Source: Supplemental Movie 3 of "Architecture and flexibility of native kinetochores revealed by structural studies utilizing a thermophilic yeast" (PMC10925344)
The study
The authors purify native kinetochores from the budding yeast Kluyveromyces marxianus by one-step capture of tagged Dsn1 (6xHis-3xM3DK) from benomyl-treated cells, and examine them by electron microscopy, cryo-electron tomography and atomic force microscopy (AFM).

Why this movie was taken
Slow AFM scans and tomograms give only static views of each particle. Here an individual isolated kinetochore (no cell, no fluorescent marker) lies on mica in buffer and is scanned repeatedly by high-speed AFM in tapping mode. Colour reports height above the surface, dark to bright; in the related figure the range is 0 to 10 nm. Single panel, about 1 s per scan, scale bar 50 nm according to the movie legend. The file has 146 frames but only about 28 distinct images, so many frames are repeats. No clock is printed.

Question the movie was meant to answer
What does the shape of a single kinetochore particle do over time in liquid, if it changes at all?

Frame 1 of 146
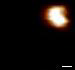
A kinetochore is the protein machine that joins a centromere to spindle microtubules. In budding yeasts, an inner set of proteins sits on the centromeric nucleosome, and the Mis12 complex, which contains the Dsn1 used here as the purification handle, links it to long, rod-like Ndc80 complexes and to Spc105. In *Saccharomyces cerevisiae*, Ndc80 and the Dam1 complex grip the microtubule tip. Flexible joints and disordered linkers probably let many such arms search for a microtubule and hold on as its end grows and shrinks. This particle has no microtubule to hold, so repeated scanning asks whether its assembly is rigid or rearranges by itself in liquid.

At the start the kinetochore is gathered into one compact mass, roughly 100 nm across and asymmetric. Its tallest material forms a continuous thick body, probably many complexes packed together, reaching the top of the height range. A lower strand curves around a shallow notch at one side, and a short tapered point projects beside it; these could be arms folded against the body, but no subunit can be identified. The tip broadens the outline, so thin extended arms could be missed. One scan cannot show whether this shape is stable or momentary.

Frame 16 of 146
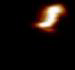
The kinetochore opens from a compact mass into a bent, elongated form without coming apart, so its assembly is flexible rather than rigid. The first change is modest: the body narrows and a low ledge appears along its base. By the current scan, probably only a few seconds from the start, the particle is a continuous S-shaped ridge, roughly 150 nm end to end. The earlier tapered point is gone, and an arm of about 50 nm now reaches out on the opposite side. Either the same end swung across or a folded part opened out; the scans are too sparse to tell.

Thermal motion at flexible joints probably drives this, though tip contact could help, and movement during the line-by-line scan could exaggerate the bends. The arm's length is near that of an Ndc80 complex (about 55–60 nm in other work), but its thickness could equally mean a bundle or another part of the assembly. Lower material flanking the ridge suggests that some parts spread closer to the mica.

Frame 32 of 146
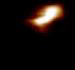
The kinetochore keeps its length while its material shifts within it. In the first of two scans the slender free arm swells into a tall, rounded lobe, giving a two-lobed particle joined by a narrower waist; the end-to-end span stays near 165 nm, but the tall area grows by about 15%, so the arm has thickened rather than pulled the particle in. In the next scan the lobe lengthens into a thick arm again, and the sharp S-bend gives way to a gently curved body with a lower tip beyond the arm. The opposite end stays nearly in place but broadens, perhaps because the middle of the ridge has folded into it.

This pattern suggests two bulky regions joined by a compliant link, with one end probably held more firmly by the mica while the other rearranges. Thinning, thickening and thinning again within two scans looks more like back-and-forth motion than one-way spreading, although pushing by the tip remains possible. Neither region can be assigned to inner kinetochore or Ndc80. Such give could help a kinetochore reorient toward a microtubule, but none is present here.

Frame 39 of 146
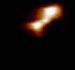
The kinetochore stretches out again, this time by thinning its middle: the thick, continuous arm resolves into a distinct outer lobe that has moved away from the main body, joined to it by a narrow, lower neck. This takes about one scan, while the main body stays in place, which strengthens the idea of two bulky regions on a compliant link with one end held by the mica. The neck remains continuous, so the particle has not split.

The neck probably exposes a link that was covered when the two regions were packed together. In other work, Mif2 (CENP-C) and Cnn1 (CENP-T) have long disordered segments joining inner to outer kinetochore, and Ndc80 bends along its rod; either kind of flexibility could contribute, but height alone cannot identify them. Lower material fringes both lobes, perhaps arms lying on the mica. Tip drag or rolling of the arm could also produce this shape.

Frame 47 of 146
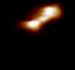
The kinetochore now bends more than it stretches. In about one scan the outer lobe swings sideways around the main body, which stays nearly in place, while the distance between their tallest points changes little. The neck swings with the lobe and straightens from a kinked path into a smoother bridge, so the link seems to act as a hinge of roughly constant length rather than being drawn out.

The neck still stands high above the mica. A single disordered Mif2 or Cnn1 chain would lie much lower, so the neck is more likely several strands or a bundle of folded complexes, perhaps with disordered segments among them. The low material below the outer lobe shrinks as the lobe moves, while the low tail at its far end travels with it. This could be a flexible arm lifting or folding back under the lobe. Thermal swinging about a surface-held body fits, but tip pushing could cause the same movement.

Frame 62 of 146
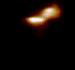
The kinetochore contracts along its link: after a scan of little change beyond a narrowing main body, the outer lobe moves inward within one scan. The particle becomes about a fifth shorter end to end and its two tallest regions move closer, so the link is not the constant-length hinge suggested earlier; it can shorten as well as bend.

The outer lobe also becomes a slender ridge reaching into the former neck, leaving a short, lower saddle beside the body. The two regions remain connected, so the neck strands may have folded into the ridge. Folding alone does not explain the scan, however: the signal summed over the particle falls by about 30%, in the lobe as well as the body, and only a faint new patch appears beside it. Both regions also lose the low fringe that surrounded them. Material may have left or become too mobile to image, or the tip's shape or the height reference may have changed, which would make the whole particle look slimmer and lower. The low tail at the far end nearly disappears for any of these reasons, or because a flexible arm drew in. The main body holds its place.

Thermal recoil of flexible linkers could explain the inward movement, as could tip pushing; motion during the scan may exaggerate the lobe's narrowness.

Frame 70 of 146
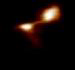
The kinetochore recoils the other way and opens to its most extended form so far. Within one scan the outer lobe moves away from the main body, and the distance between their peaks grows from roughly 65–90 nm to nearly 130 nm. The ridge that had reached into the neck is withdrawn into a shorter lobe, leaving one thin, low, slightly bowed strand as the only visible connection.

This revises the view of the neck as necessarily a bundle: much of its earlier height was probably folded material packed over a slimmer tether, although a sharper tip since the previous scan could also help it look thin. The strand's modest height could fit a coiled-coil rod such as Ndc80, a few disordered linkers together, or DNA. In other work about 40% of purified *K. marxianus* kinetochores were doublets and nuclease halved that share, which suggests a DNA tether between units (PMC12226651); height alone cannot identify the strand. Its bow suggests it is not pulled fully taut.

The main body regains height, so its earlier lowering was reversible. Low material fans out beside the outer lobe, perhaps flexible arms released from beneath it. Thermal motion fits, though tip drag could have helped pull the lobes apart.

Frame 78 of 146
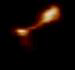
The kinetochore extends further, and the extra length seems to come partly from the main body rather than from stretching the thin tether alone. Within one scan the outer lobe moves outward and sideways, widening the gap between the lobes by about a quarter, to roughly 160 nm. The body holds its place but now tapers into a thicker root where the tether leaves it, while the slender part of the tether stays similar in length and gently curved. Folded complexes or linker segments have probably been paid out from the body, so it may act as a reserve of slack.

Both lobes lose height, the outer one most, where a tall ridge now sits beside a lower shelf. This fits material being drawn out or settling onto the mica, though a small shift in the scan's height level could lower both together. The faint low material follows the outer lobe, so it probably belongs to that lobe as flexible arms. Thermal motion remains plausible, but continued outward movement makes tip drag harder to exclude.

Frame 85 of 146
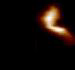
The kinetochore swings its outer lobe to the other side of the main body, a turn of roughly 100° within one scan, while the body holds its place. The link therefore works as a loose swivel as well as a tether that lengthens and shortens. The lobes' peaks are now only 65–70 nm apart, about 40% of the previous distance, and the thin strand has given way to a tall ridge with a sharp elbow where it leaves the body. The extended material has probably refolded into this ridge and the body, and both regions have regained height, so the earlier lowering was not permanent flattening onto the mica.

The low, flexible tail still lies at the outer lobe's far end, which suggests this is the same lobe, though a different arm could have unfolded as the first retracted. The tail reaches the image edge, so its full length is unknown. Such a reversal argues against steady one-way tip drag, but a knock from the tip could have freed the lobe for thermal recoil.

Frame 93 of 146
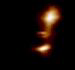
The kinetochore swings its outer lobe partway back, by roughly 50–60°, and unfolds again to about twice the previous distance between peaks, near its earlier maximum. This supports a reversible swivel and tether. The main body holds its place and rounds up as the tall elbow disappears, so the new reach probably came from that refolded material. A low strand now leaves the body and fades to faint material before the outer lobe. The link could be a thin, mobile linker there, but detachment cannot be excluded from this scan alone.

Beside the strand's end lie two short, thin bars with abrupt edges, parallel to each other and probably to the fast scan lines. They suggest that the outer lobe or a flexible arm was caught briefly and then jumped during the scan, so some movement is faster than about a second and the apparent gap may be exaggerated. A real side arm is less likely but possible. Thermal motion and tip knocks both fit.

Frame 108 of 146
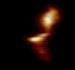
The kinetochore first holds its extension while the outer lobe opens, then recoils. In one scan the lobe splits into a fork with two prongs pointing away from the tether, perhaps flexible arms coming apart. One prong lies nearly along the scan lines, so a single mobile arm caught twice could look similar. The paired bars recur at the strand's end, shorter but in the same place, so a real mobile side arm is more plausible than I allowed earlier.

Within about another scan the lobe swings sideways and moves inward, cutting the distance between peaks by roughly a quarter. A slender, tilted strand now runs from the lobe toward the body's root, with only low material between them. This coordinated return makes the earlier gap more likely a low linker than a break. The body's tallest material shifts toward the tether, as if slack were gathering there. A low, broad patch remains beyond the retracted lobe, probably arms still lying on the mica, though shed material cannot be excluded. Thermal recoil or a tip knock could cause this.

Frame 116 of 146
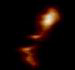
The kinetochore lets its outer lobe out again: within one scan the inward recoil reverses, and the distance between peaks grows by roughly half, to 180–185 nm, farther than at any earlier time. The lobe drops to about mid-height and spreads into a ragged, tapering strip, as if packed complexes had loosened and settled onto the mica. The low patch beyond the retracted lobe is replaced by this taller strip, slightly displaced, so that patch was more likely its flexible arms than shed material. Spreading is not the whole account, though: the lobe's summed signal falls by almost half while the body's is unchanged, so some of its material has left, moved to the link or become too mobile to image.

A faint strand leaves the body and ends in a thin bar close to where the lobe lay before, then almost nothing shows until the lobe's abrupt, flat edge. The lobe was probably caught briefly near the body and then jumped within the scan; equally, the bar could be a side arm on the tether. The recoil I described earlier may therefore have been a brief excursion. Detachment is again possible. The main body stays put while its tall material spreads back across it, suggesting internal rearrangement. Thermal motion or tip knocks could drive this.

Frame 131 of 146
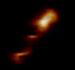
The kinetochore reaches outward again, and the main body gives way after it. In the first of two scans the outer lobe shifts away by about 35 nm and the body's tallest material follows by about 15 nm, so their separation grows by roughly 15–20 nm to about 200 nm. In the second, both move by about 10 nm and that separation holds. The body's far end moves little, but the body narrows and begins to resolve into two lumps, which suggests that it is itself several packed complexes that can slide or unfold under the pull of the link.

The lobe's ragged strip shrinks first to a wedge, then to a thin, slanted ridge with a short, low tail. Its summed signal keeps falling, by more than a third over the two scans, while the body's barely changes. Its arms have folded under, become too mobile to image, or been lost; the scans cannot say which, but a change in tip or height level should have dimmed the body too. The bar beside the tether recurs and follows the body's root, so it is more likely a side arm or a lump on the link than the single jump I favoured earlier. The parallel shifts suggest the lobe is still attached, but tip drag or drift of the surface could also cause them.

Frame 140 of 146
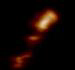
The kinetochore loosens its outer lobe again within one scan. The slanted ridge drops in height and breaks up into a short string of low lumps, with a faint strand pointing back toward the link and the tail reaching farther out, close to the image edge. The remaining arms have probably spread out on the mica. The lobe's summed signal stays near the low level of the last scan, so the material that disappeared earlier has not come back into view and lasting loss remains possible. The lobe's peak lies roughly a tenth farther from the body's, at about 220 nm, although a small drift of the whole particle adds to its apparent movement.

The main body keeps its far end nearly in place while its tallest material smooths into one ridge running toward the tether, so its division into two lumps was at least partly temporary. The bar persists, thicker and still close to the body's root, supporting a real lump or side arm on the link. No strand is visible between bar and lobe, so a thin, mobile linker remains an inference; tip disturbance or detachment remains possible.

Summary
A kinetochore joins centromeric DNA to moving microtubule ends through many complexes connected by joints and disordered linkers. With no microtubule present, this particle behaved as two bulky regions on a compliant link. The file holds 19 different scans, evenly repeated, so it covers about 18 s if each scan took 1 s and none was omitted.

It began as one mass roughly 100 nm across (frame 1, 0 s), opened into an S-shape (frame 16, ~2 s), thickened at its free end without shortening, then showed two lobes joined by a neck (frame 39, ~5 s). The outer lobe swung slightly, drew in, then moved out on a thin tether until the peaks were about 160 nm apart (frame 78, ~10 s). It swivelled and refolded (frame 85, ~11 s), extended again, recoiled (frame 108, ~14 s), and ended about 220 nm away as low, scattered lumps (frame 140, ~18 s). The main body was steadier, probably held by mica; its far end crept about 40 nm from frame 39 on, with no landmark to separate drift from pulling. Reversible folding therefore rode on a net trend toward a longer, lower particle.

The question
The movie answers this partly. It clearly shows that this kinetochore changes shape from scan to scan: it opens (frames 1–16), bends (39–47), shortens (47–62), lengthens (62–78), refolds (85) and extends again (93). The returns show flexibility rather than simple one-way collapse, yet the particle finishes longer and lower than it started (140), so gradual unravelling, spreading on mica or loss of material is also likely. The authors' legend for Supplemental Movie 3 attributes the changes to the kinetochore's handle regions; if this is that movie, the mobile tether and outer lobe are probably the handle and the steadier body the brush head.

It does not show what drives the motion, since thermal motion and tip pushing look alike here, and high-speed AFM can break even streptavidin–biotin binding under gentle scanning (PMC7496922). Nor does it identify the moving subunits, show typical behaviour from one particle, or prove the late outer lobe is still attached, because gaps appear from frame 116. In the companion movie another particle keeps two lobes at a fairly steady distance, usually with a visible link, through about 50 images, so repeated scanning does not always pull these particles apart.

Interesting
1. The link's length seems to come from stored material: the main body tapers into the tether (frame 78), and a folded ridge disappears on re-extension (85–93). This could be slack that lets a kinetochore follow microtubule ends. Confidence is moderate. DNA is an alternative link, since nuclease cuts the share of doublet *K. marxianus* kinetochores from about 40% to 20% (PMC12226651). Shortening Mif2 or Cnn1 linkers should reduce the maximum reach if they form the link; nuclease should cut it if DNA does.

2. A short bar recurs near the body's root (frames 93–140, except 108, where the lobe's ridge lies there), moving with it. It could be a side arm or folded knot on the link; a lobe caught by the tip could mimic it. Confidence is low to moderate. Rotating the scan direction would test this, and Ndc80 or Spc105 tags could identify it.

3. The outer lobe loosens more than the main body: from frame 108 to 140 its summed signal falls by almost two-thirds while the body's hardly changes. It may hold the more weakly packed arms, lost or too mobile to image. An earlier 30% drop across the whole particle (frame 62) is different and could be a tip or height-level change. Confidence is low, because tip damage or detachment could contribute. Varying tapping force, adding mild crosslinker and measuring calibrated particle volume would separate these; adding microtubules would show whether the loosened lobe binds them.

